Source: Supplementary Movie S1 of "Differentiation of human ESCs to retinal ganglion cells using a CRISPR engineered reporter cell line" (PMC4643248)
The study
The authors work on an adherent culture protocol meant to direct human embryonic stem cells towards retinal ganglion cells. They use A81-H7, an H7 line edited with CRISPR-Cas9 so that a membrane-targeted mCherry is made from the BRN3B (POU4F2) gene, a marker of retinal ganglion cells.

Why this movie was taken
It covers the start of the protocol. Stem cell colonies were broken into small clumps, plated on dishes coated with 1% Matrigel (an extracellular matrix preparation), left about an hour to attach, then covered with cold N2B27 differentiation medium containing 2% Matrigel (day 0). The dish was then moved to the microscope stage and filmed for 88 h, one image every 15 min, at 20x. This is a single field in phase contrast: there is no fluorescent marker, so grey levels reflect optical differences in the cells and medium, not a reporter. No clock or scale bar is printed in the frames.

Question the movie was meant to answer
How do the plated cells and clumps behave, and does their shape or arrangement change, during the first days after the Matrigel layer is added?

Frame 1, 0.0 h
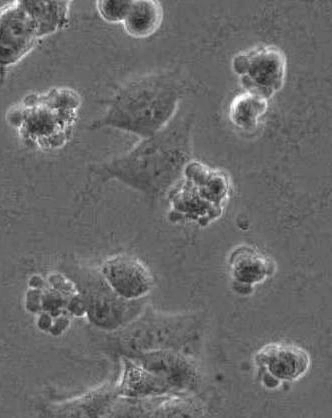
Human embryonic stem cells are epithelial: E-cadherin joins them to their neighbours, and integrins anchor them to matrix proteins such as the laminin in Matrigel. Breaking colonies into clumps strips away many of these contacts. In other human stem cell work, this loss overactivates actomyosin contraction, so cells bleb and often die unless they re-attach and find neighbours. Here the survivors have matrix below and dilute Matrigel above, in medium that favours neural differentiation. In other studies, overlaid Matrigel can prompt pluripotent cells to polarise and enclose a lumen; the movie asks whether these cells reorganise at all.

At the start, the population is split by how well it has attached. Some cells have already gripped the coating: two near the centre and a group below them are thin and low in contrast, with broad lamellae and pointed edges, and some touch or overlap. A thicker, smooth-edged patch at one corner is probably a cohesive clump. Many others remain rounded and covered in grape-like blebs, consistent with dissociation stress or apoptosis, though one frame cannot separate recoverable blebbing from death. A smooth, refractile pair of round cells could be freshly divided or simply not yet spread. No lumen is evident.

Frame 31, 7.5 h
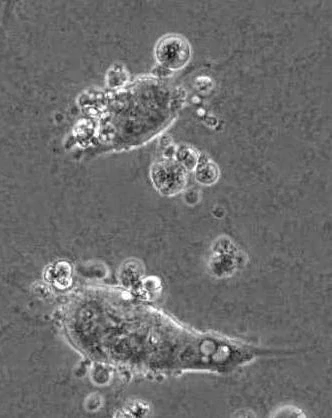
The attached cells have pulled together into two compact, multicellular islands, while most of the isolated cells have died. The two spread cells near the centre aligned along their shared border and lengthened together. By about 3.5 h a blebbing neighbour had smoothed and joined them, and the thin sheet then narrowed and thickened, so it now stands out with a bright rim. This fits cadherin contacts engaging and cortical actomyosin drawing the edges in, though neither is labelled here.

The lower group did the same and drew in its far end late in the interval. A blebbing cell touching it smoothed and merged within about 2 h; another, farther off, smoothed, spread, reached the group through a narrow bridge and became its tapered end. At least three blebbing cells were therefore recovered and recruited, as with the dynamic blebbing of freshly plated human embryonic stem cells in other work [PMC6414319].

Contact did not guarantee survival. At 3.0 h a cell rounded up abruptly at the lower group's edge and broke into vesicles within half an hour. A cell beside the upper pair smoothed, touched it, then burst at about 3.5 h, and the one below smoothed before turning granular. Their vesicles cling to the islands. The clear vacuoles in the tapered end could be swollen endosomes or engulfed debris. They are not evidence of a shared lumen.

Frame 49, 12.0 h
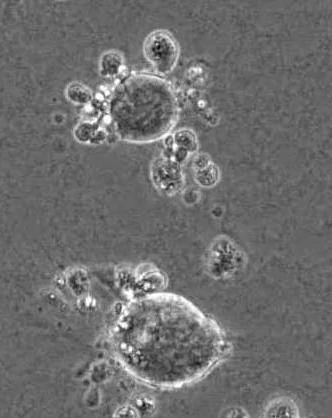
Both islands are rounding up, behaving like cohesive tissue whose cell-cell adhesion and cortical tension now outweigh spreading on the matrix. The upper island shortens steadily into a near-disc, drawing away from the dead cells along its flank. The lower one keeps its tapered arm until about 10.0 h, then pulls most of it in within half an hour, which suggests a released attachment under tension. Its tip briefly points outward again before the island compacts further. The opposite edge also withdraws, leaving faint strands, probably retraction fibres, and debris on the dish. Actomyosin contraction probably drives this, but weaker matrix adhesion would look similar.

The vacuoles in the arm give way to one large vacuole, which then shrinks and disappears, favouring transient endocytic compartments over a lumen. Bright granules inside the island gather at its withdrawing edge; they may be engulfed debris. No lumen is discernible, though thickening could hide a small one. The unspread cells nearby have not recovered.

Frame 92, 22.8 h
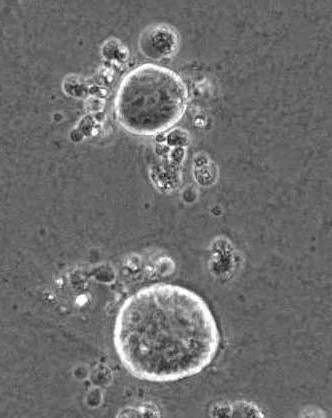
Both islands finish turning from spread patches into compact, smooth-edged aggregates. The lower island loses its remaining point by 13.8 h, then its ragged opposite margin rounds in by about 17.5 h; after a slight flattening, it is nearly circular by 21 h. Its outline covers about the same area, so the cells are mainly redistributing within it. The rim, now bright all round, suggests a taller, steeper-sided mass, as expected when cell-cell cohesion and cortical tension outweigh spreading. The upper island gains a clean border from about 17.5 h and shifts slightly away from the debris below it, so it is not rigidly fixed in place.

The granules at the lower island's withdrawing edge give way to scattered bright bodies and ring-like vesicles farther in, most obvious at 17.5 h and mostly gone by 22.8 h. They may be engulfed debris being degraded, though bodies moving out of focus would look similar. No persistent lumen appears. The dead cell above the upper island balloons around its clumped contents, consistent with secondary necrosis.

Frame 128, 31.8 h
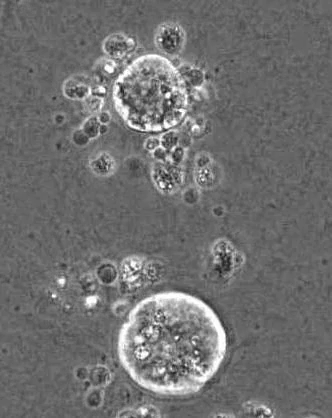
Both islands stay cohesive through abrupt bouts of contraction, while their interiors fill with vesicles and refractile bodies. Ring-like vesicles return to the lower island by 24.2 h. At 24.5-25.0 h the two islands distort at the same time: the upper one pulls into a ragged, angular shape, losing about 15% of its area, and the lower one notches at its debris flank and bulges opposite. Both are largely rounded again within about an hour. Neighbouring remnants neither shift nor blur, so the tissue itself moved, probably by actomyosin contraction. A shared trigger is possible, but a single coincidence proves nothing.

The upper island becomes moderately granular during this bout, then turns angular again at 31.0 h and conspicuously granular by 31.2 h. In the lower island the bodies keep changing position and number. They may be dying cells or fragments being retained or engulfed, although rounded mitotic cells and vacuoles could contribute. Their return weakens my earlier suggestion that one batch of debris was simply being degraded.

The lower island also bulges toward its debris at 28.2 h, draws into an oval by 29.2 h and rounds out. It ends only slightly larger, and the upper one has not measurably grown. By 31.8 h a smoother outer zone partly surrounds its vesicle-rich interior, but no continuous cavity boundary shows a lumen. Outside, the smooth refractile cell above this island turns granular by 28.8 h, probably dying, while the ballooned dead cell above the upper island shrinks, consistent with membrane failure.

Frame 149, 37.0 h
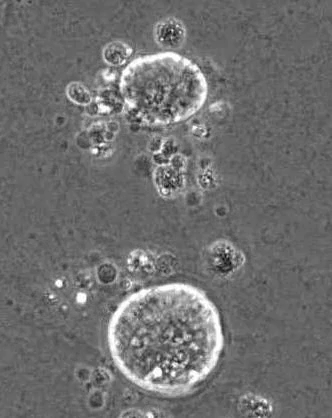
The islands are growing while behaving as mechanically active tissue. The lower one covers roughly 15% more area than at 31.8 h and the upper about 10%. Proliferation could explain this, but no division is resolvable, and flattening or swelling remain alternatives.

The upper island is the more mobile. Its debris-facing edge becomes ragged around 33.5-34.5 h and rounds up by 35.2 h; the island then stretches into an oval and shifts away from the debris on that flank. Its far edge reaches where dead cells lay, so this is displacement plus reshaping, probably from uneven adhesion and cortical tension.

In the lower island, the large ring-like vesicles give way to finer granules after about 33.5 h, and a bright body persists at the margin from 35.2 h, joined by a second at 37.0 h. These could be dying cells being expelled or rounded mitotic cells. The smoother periphery remains, but a cleft-like line at 32.5 h vanishes within an hour, so there is still no convincing lumen.

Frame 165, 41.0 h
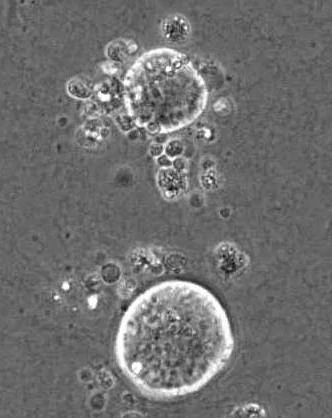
Both islands remain cohesive and deformable, but dying cells or their remnants seem to be collecting at the edges. The upper island's oval is temporary: its long axis turns through roughly a right angle by 37.8 h, and it then relaxes to a near-disc, with little net displacement. At 40.0-40.2 h it draws out a blunt corner for about half an hour and rounds up again. Shifting cortical tension or uneven adhesion could do this. Just then a smooth, rounded profile appears under its far edge from the lower island; by 41.0 h refractile vesicles lie at that margin. A cell swelling and breaking up would fit, although separate bodies changing focus could look alike.

The lower island enlarges slightly and its coarse vesicles thin out, leaving a finer, more even interior. Its flank blunts into a shallow corner by 40.2 h. One bright body remains just inside the rim, ring-like around 39.8-40.2 h. If it is the same body, several hours' persistence argues against my mitotic alternative and favours a retained dead fragment, perhaps in a vacuole. No lumen is evident.

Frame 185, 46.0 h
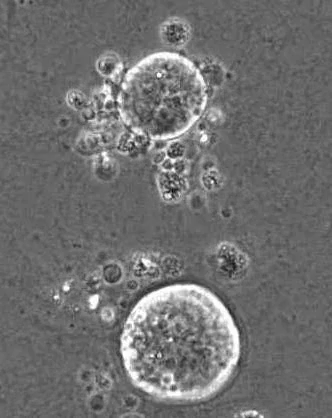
The islands keep changing shape without breaking cohesion, and growth continues, more clearly in the upper one. The lower island's outline becomes angular, with blunt shoulders by 42.8 h, rounds again by 44.2 h, flattens along its debris-facing flank at 45.2 h and then recovers. Its area rises only about 5%, so local shifts in cortical tension or matrix grip probably drive these shapes more than proliferation. Small vesicles appear along the flattened flank by 46.0 h, which could be marginal cells blebbing or dying. The bright body inside the rim opens into a ring by 41.8 h, and a similar ring later lies farther round the margin. If it is the same body, a degrading fragment is being carried by cell rearrangement or rotation.

The upper island enlarges by roughly 10%, about 2% per hour, which dividing cells could supply, though flattening would look alike. It also shifts toward the lower one. Several neighbouring remnants move the same way, suggesting they are stuck to it or pushed by it. The vesicles at its far edge give way to transient bright interior bodies, consistent with engulfment, though focus remains an alternative. Neither island shows a persistent lumen.

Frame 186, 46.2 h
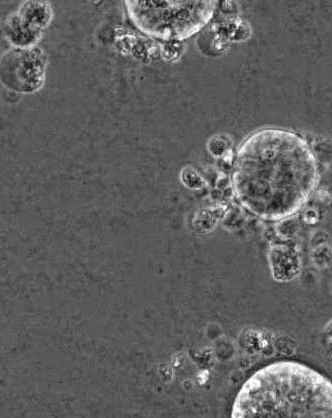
The islands themselves barely change in this quarter hour. Both, with most of the remnants around them, are displaced together by nearly the same distance and direction, so the dish or stage was moved. This is not migration, and the two islands keep their spacing.

Two rounded dead bodies do not travel with the rest: the one beyond the upper island's far edge and one at the outer end of its debris flank are missing from where the shift should have placed them. They were probably loosely held and washed off or drifted away, perhaps during dish handling or a medium change, though no such step is documented here. The islands and most of the debris stayed in place through it, which fits matrix grip or embedding in the overlay.

The new view reveals part of a third compact, smooth-rimmed, vesicle-rich island bordered by remnants, and swollen dead cells farther off. Rounding into cohesive aggregates is therefore not peculiar to the first two. No lumen is visible in it.

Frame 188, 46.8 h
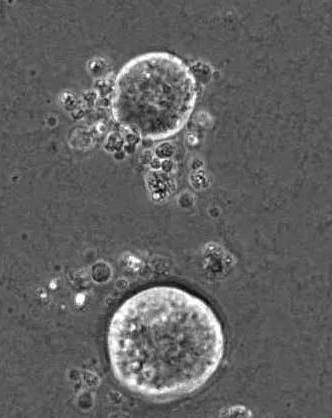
The upper island changes little over this half hour, while the lower one now covers about 8% less area than at 46.0 h, when it was last fully in view. Both islands and the remnants around them are displaced together in two steps, with the islands' spacing nearly preserved, so the field was moved again and the tissue did not migrate. The third island has left view. The dead bodies keep their places around both islands through these moves, which supports their being held by matrix, by the islands or by both.

The lower island is compact and nearly circular, still cohesive, with coarse vesicles concentrated toward one margin. Its smaller outline could be a contraction, but focus shifts too, so it is not secure. The upper island looks slightly lopsided at 46.5 h and rounder by 46.8 h, which need not be contraction for the same reason.

That focus change turns the same remnants from granular bodies into bright spots and back within minutes. Some ring-to-granule changes I linked to engulfment or degradation may therefore have been optical. The broad bright rim at 46.5 h is likewise no evidence of an epithelial layer, and neither island shows a lumen.

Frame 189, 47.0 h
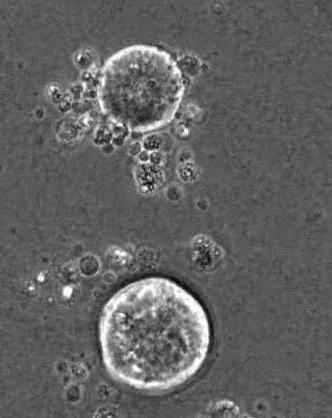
The islands hold together, and only the lower one may have changed shape. The islands and their remnants are displaced together by almost the same amount, so the field was moved again and the tissue did not migrate. The remnants keep their places around both islands, so whatever holds them survived another move.

Relative to those remnants, the lower island draws in slightly on both flanks and becomes more angular, with a blunt shoulder toward the debris and a small notch in its far margin. This resembles the quick, reversible shape changes seen earlier and probably reflects uneven cortical tension, although focus changed too and could account for a few percent in width.

Inside it, the coarse vesicles along one margin are less distinct, and a dark, slit-like crease appears near the opposite flank. The crease could be a boundary between cells or a fold, but with focus shifting and no enclosing wall it is not evidence of a lumen. The upper island stays nearly circular and essentially unchanged in size.

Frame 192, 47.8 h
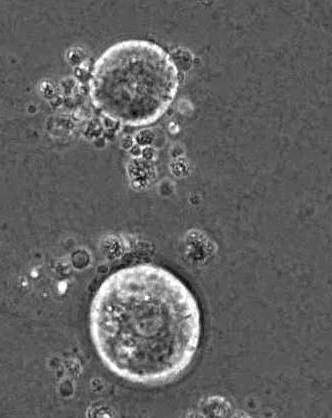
The lower island relaxes its angular shape and bulges toward the upper island, again deforming without losing cohesion. Relative to the surrounding remnants, which all shift together with another small field movement, its debris-facing edge advances mostly after 47.3 h while the opposite edge nearly holds. It becomes about 7% longer with little change in width, and dark remnants now press against the advancing margin. A local drop in cortical tension or renewed spreading could do this; the change is too quick and one-sided to be explained by growth alone.

The slit-like crease fades by 47.3 h, so it was no lasting boundary or cavity. By 47.8 h a faint round outline, about a fifth of the island's width, appears near its centre. This could be a vacuole, an engulfed or rounded cell, or a small lumen; with focus still varying and only one clear view, it needs to persist before it counts as a cavity. The upper island keeps its size and shape.

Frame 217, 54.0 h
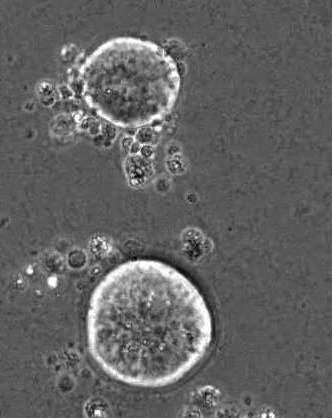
Both islands enlarge, each by roughly 18% in area, while remaining closed, cohesive masses. The remnants shift only slightly, so this is real expansion, not field movement. Proliferation is now a better candidate than earlier, because both islands grow similarly and at a rate plausible for dividing stem cells, but no division is resolvable and flattening or swelling could contribute.

Growth does not suppress contractility. The lower island becomes lopsided and angular by 49.8 h, pulls its debris-facing edge back and rounds by 51.0 h, then advances it again by 53.0 h. Some remnants along that side move outward relative to others, probably pushed or dragged. The upper island mainly widens from about 52 h, and its rim becomes more beaded, perhaps as individual marginal cells bulge.

The round outline I flagged at 47.8 h is gone by 48.8 h, so it does not support a lumen. The lower island's coarse vesicles largely give way to finer texture with small, shifting refractile bodies, though cell death, mitosis and focus cannot be separated here.

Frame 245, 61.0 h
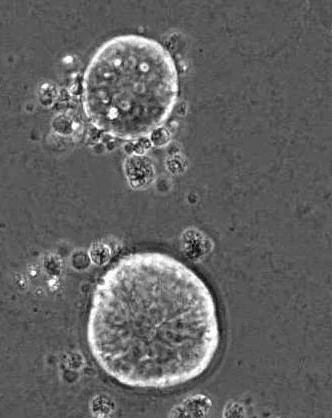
The lower island shows its first sustained sign of internal order: its cells probably lengthen and align along radii, as in a polarising epithelium. Its mottled interior becomes streaked from about 56-57.5 h, and a small bright focus or short line comes and goes near the centre from 57.5 h. By 61.0 h streaks run between rim and centre, with one long seam reaching a flank. In other stem cell work, clumps embedded in Matrigel become a neuroepithelium whose apical surfaces face a single lumen [PMC3554725]. The focus could be such a site, but no open cavity is clear and polarity is unlabelled; folds or compaction could also contribute.

Contractility continues, with that flank notching at 56.2 h and denting at 58.8 h before rounding. Both islands grow roughly 12%, consistent with proliferation. The upper one lengthens toward the lower, pushing remnants at its edge, and shows no clear radial pattern. Scattered refractile and ring-like bodies fill it mainly after 59.8 h; they may be dying cells, vacuoles or mitoses.

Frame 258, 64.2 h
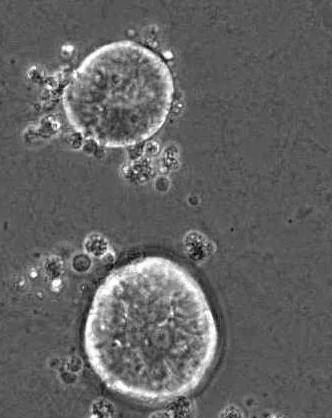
The lower island's interior is probably organising around several sites rather than one. The single central focus and long seam of 61.0 h give way to short bright slits: two by 61.5 h, a curved central one at 62.0 h, then separate foci near both flanks and the centre from 63.2 h. Fine streaks converge on some of them, as expected if neighbouring cells are building apical surfaces and small slit-like lumens. Their changing shapes fit a remodelling epithelium, but dying cells, cell borders and focus remain alternatives. A central ring at 64.2 h could be a rounded cell, vacuole or cavity. My earlier idea of one central site now looks too simple.

The island tapers toward the upper one by 62.5 h, then partly rounds again and ends slightly longer.

The upper island widens by about a sixth, mainly into its debris flank, displacing remnants outward. Its refractile bodies mostly disappear by 63.8 h, leaving finer texture around a hazy paler centre. Proliferation, flattening or swelling could contribute to the widening.

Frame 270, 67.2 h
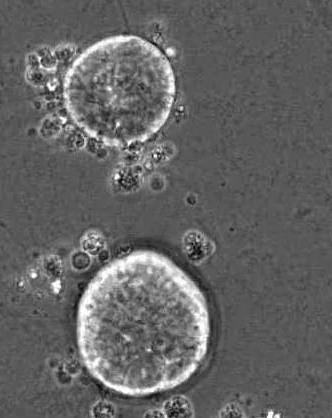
The lower island keeps remodelling inside without settling on a stable lumen. Its bright slits become a curved one at 64.8 h and a small triangular one at 65.2 h, then fade. Longer streaks replace them by 66.2 h, and at 66.8 h these fan from mid-island toward the margin facing away from the upper island. That still fits elongated cells meeting at small apical sites, but the pattern is finer again by 67.2 h, so focus or tissue movement may contribute. The ring I flagged at 64.2 h is gone by 64.8 h and does not support a cavity.

This island hardly grows. It creeps toward its debris flank past nearly stationary remnants, notches on the opposite flank at 65.8 h, and ends angular.

The upper island pulls in its debris flank until 66.2 h, then re-advances within half an hour as the remnants there rearrange, probably pushed. Uneven contractility and matrix grip could explain both movements. A fine straight thread meets its far edge from 66.2 h; a matrix strand or debris fibre seems likelier than a neurite this early.

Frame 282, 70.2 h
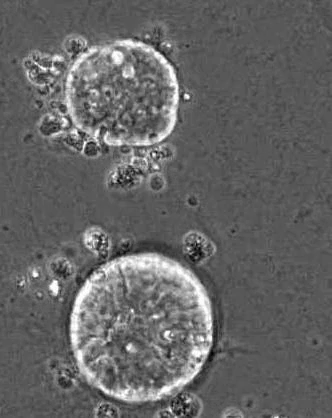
The lower island keeps its radial order while the sites where its cells probably meet link up and separate again. A short bright slit lengthens by 68.2 h, breaks into foci at 68.8 h, then reappears as a jagged line that extends in two directions from a central focus by 69.8 h. By 70.2 h only separate foci remain, with long seams running in from the margin. Elongated cells remodelling narrow apical seams would fit, but folds or focus could contribute, and no open lumen persists.

This island leans at 68.8 h, then rounds and ends roughly 14% larger, consistent with proliferation or flattening. Its debris-facing margin advances onto a smooth round remnant, which darkens and is lost by 70.2 h, perhaps covered, ruptured or engulfed. Refractile bodies gather at the opposite flank from 69.2 h, possibly dying or mitotic cells. A fine, straight thread becomes visible just outside that flank at about 69.2-69.8 h; it could be matrix under tension or a thin cell process.

The upper island widens into its debris flank around 69 h, then retracts, flattening toward the lower island and notching near the debris. It hardly grows. Two large refractile bodies appear near its far edge by 70.2 h; vacuoles or rounded cells are possible.

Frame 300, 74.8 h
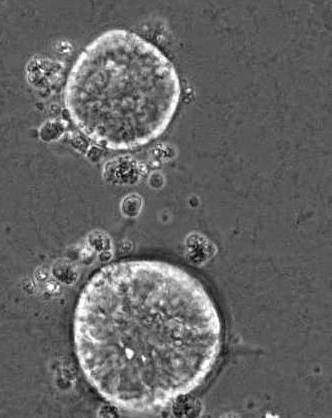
The lower island keeps its radial order, and one probable cell-meeting site is becoming more stable. After a focus below centre comes and goes and a brighter central slit appears at 72.5 h, a compact focus holds nearly the same place from 73.2 to 74.8 h, joined by a smaller one. Streaks fan from them toward the nearby margin, strengthening the case for elongated cells sharing small apical sites or slit-like lumens. Refractile dead fragments remain possible, and no enclosing cavity wall is resolved.

This island barely grows but shifts away from the upper one and from its debris flank, past nearly fixed remnants, so uneven traction or tension is likely. A fine thread at its advancing flank does not lengthen, favouring matrix or debris over a neurite.

The upper island pulls in its far edge by 71.0 h, then re-extends, fills its notch and ends roughly 10% larger. Its two large refractile bodies vanish by 71.0 h. A loose rounded cell, of unseen origin, appears among the remnants by 71.8 h and moves between the islands.

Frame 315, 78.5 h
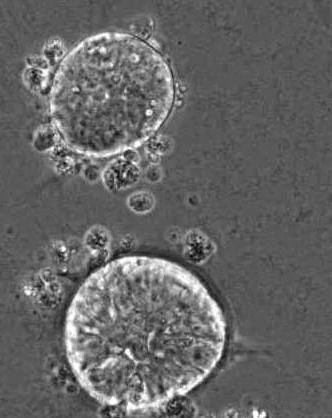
The lower island is becoming more epithelium-like: its probably elongated cells now align radially around much of its circumference and seem to share a persistent meeting site. The focus below centre draws out into a line joining its smaller neighbour by 75.5 h, thins and curves at 76.0 h, shortens again by 76.5 h, and is branched by 78.5 h, with seams running toward the margin. This reshaping in nearly one place over about five hours favours a remodelling apical junction or slit-like lumen over a passing dead fragment. A second curved slit near the centre at 78.5 h needs to persist before it counts as another site; no open cavity is resolved. The island grows by roughly 10%, consistent with proliferation or flattening.

The thread at this island's flank broadens by about 77.5 h into a small, pronged triangle with its base on the margin. That makes loose debris less likely and fits a marginal cell spreading outward or matrix being pulled in. A second faint fan emerges by 78.5 h among the remnants beside the upper island.

The upper island pushes out a blunt point away from its debris flank at 76.0-76.5 h, then relaxes and advances against the remnants opposite, probably through shifting cortical tension. It ends somewhat larger. Small round bodies multiply inside from 77.2 h, possibly vacuoles, dying or mitotic cells, but it shows no lasting radial order.

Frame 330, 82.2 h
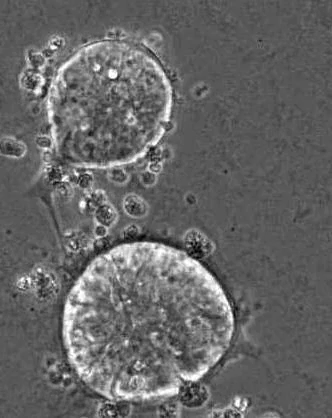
The lower island keeps reorganising inside, and its most stable probable meeting site does not last. The branched focus breaks up by 79.0 h and fades by 79.8 h, while the second curved slit becomes a cluster of short pieces and disappears by 80.5 h. A new central slit at 81.5 h is gone by 82.2 h, so I overstated the move toward a fixed apical site. Radial streaks still fit elongated cells, but tissue movement or focus may hide their meeting points. The island grows by roughly 10% and advances toward the upper one; a sharp marginal notch beside a dark remnant appears by 82.2 h, probably uneven contraction or a local anchor.

The upper island draws into a teardrop at 81.0-81.5 h, then partly relaxes. Its point faces a thin fan that broadens by 80.5 h, swings round and becomes a taut-looking strand reaching remnants near the lower island by 82.2 h. This could be a spreading cell with a process, or matrix under tension; a neurite cannot be identified.

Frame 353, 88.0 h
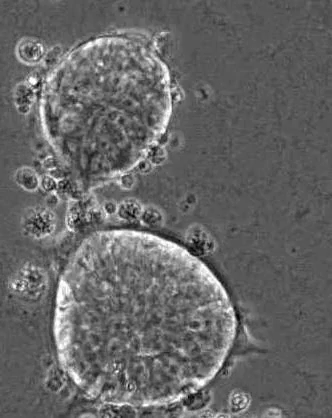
The islands end the movie larger and nearer each other, still cohesive and separate. The lower one grows by roughly 20% and the upper somewhat less, consistent with proliferation. The lower smooths out its notch within about two hours before becoming angular, so that anchor or contraction was temporary. Several bright angular slits open inside by 83.2 h, shrink and scatter, and are followed by a tailed ring at 86.0 h that fades. By 88.0 h finer texture, short radial streaks near the margin and one thin line remain. Elongated cells remodelling small apical seams still fit, but no stable lumen is shown.

The upper island now shows radial order too: at 83.8 h lines run in from its margin to a central focus, and a short branched slit lies near its centre at 85.2 h. Both are brief, but its cells may be following the lower island's course. It draws into a point toward the lower one after 86.0 h, with interior streaks converging there, as if cells align along a local pull.

The taut strand vanishes between 82.8 and 83.0 h, suggesting release under tension, and a shorter one bridging the gap is lost by about 84.2 h. These could be cell processes or matrix fibres. The pronged extension on the lower island's flank persists. The gap narrows by roughly 45%, and remnants pack into it. Over 88 h, surviving clumps became growing, contractile, probably partly polarised aggregates; retinal identity cannot be judged here.

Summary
Human embryonic stem cells depend on adhesion to neighbours and matrix, and this field showed that dependence early. At 0 h, thin spread cells lay among rounded, blebbing ones. By 7.5 h the attached cells had gathered into two islands, which between them recruited at least three recovered blebbing cells, while most isolated cells had died. The islands drew in their arms and ragged edges by 12 h and were compact and smooth-rimmed by about 23 h, probably because cadherin adhesion and actomyosin tension outweighed spreading. They then deformed repeatedly without breaking, at 24.5-25 h both at once. Each covered about 30% more area by 46 h than at 23 h, and then about 2.5 times its 47 h area by 88 h (roughly 2% per hour), probably mainly through proliferation, although no division was resolved. From 56-61 h the lower island showed radial streaks and short bright slits, which fits elongated cells meeting at small apical sites; the upper showed clear radial lines only at about 84 h. These sites kept remodelling, and no stable lumen appeared. By 88 h the islands were closer but still separate, with remnants packed between them.

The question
The movie answers this partly. The change in shape and arrangement is clear: spread cells and small clumps (0 h) become compact, rounded islands (7.5-23 h) that enlarge (46, 67 and 88 h), while most unattached cells die. Internal reorganisation is suggestive only. Radial streaks and slits (61-88 h) fit early epithelial polarity, and the authors' legend calls this neuroepithelium formation, but folds, dead fragments and focus remain alternatives, and several candidate lumens vanished. The movie cannot show that the Matrigel layer caused any of this, because there is no uncovered control, and two full islands plus a glimpsed third are a small sample. Retinal or neural identity cannot be judged.

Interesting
First, at 24.5-25 h the two separate islands contracted or distorted in the same half hour, and vesicles and refractile bodies increased inside both over the next hour. Nearby remnants stayed still and sharp. I am sure of the shape change, but not that it had a shared cause such as temperature or medium; coincidence is possible. Myosin and caspase reporters over many islands, with a log of stage conditions, would test it.

Second, radial streaks and shifting slits could be an epithelium making several small apical sites before one lumen. In other work, clumps embedded in full Matrigel in similar medium had smooth edges and a lumen within 24 h [PMC3554725]; here the smooth edge came on time but no lumen was resolved, perhaps because the overlay is dilute or the cells lie on a coated dish. Confidence is moderate to low. ZO-1, PODXL, aPKC and laminin staining around 60-80 h, with and without the overlay, would test it.

Third, the islands made local extensions: the lower one a thread from about 69.5 h that became a pronged triangle and lasted to 88 h, the upper one a fan and strand at 78.5-83 h and then a point toward its neighbour. These could be pulling through shared matrix or cells starting to spread outward; neurites seem less likely. Confidence is low. Bead-tracked matrix, myosin inhibition and longer filming with TUBB3 staining would help.

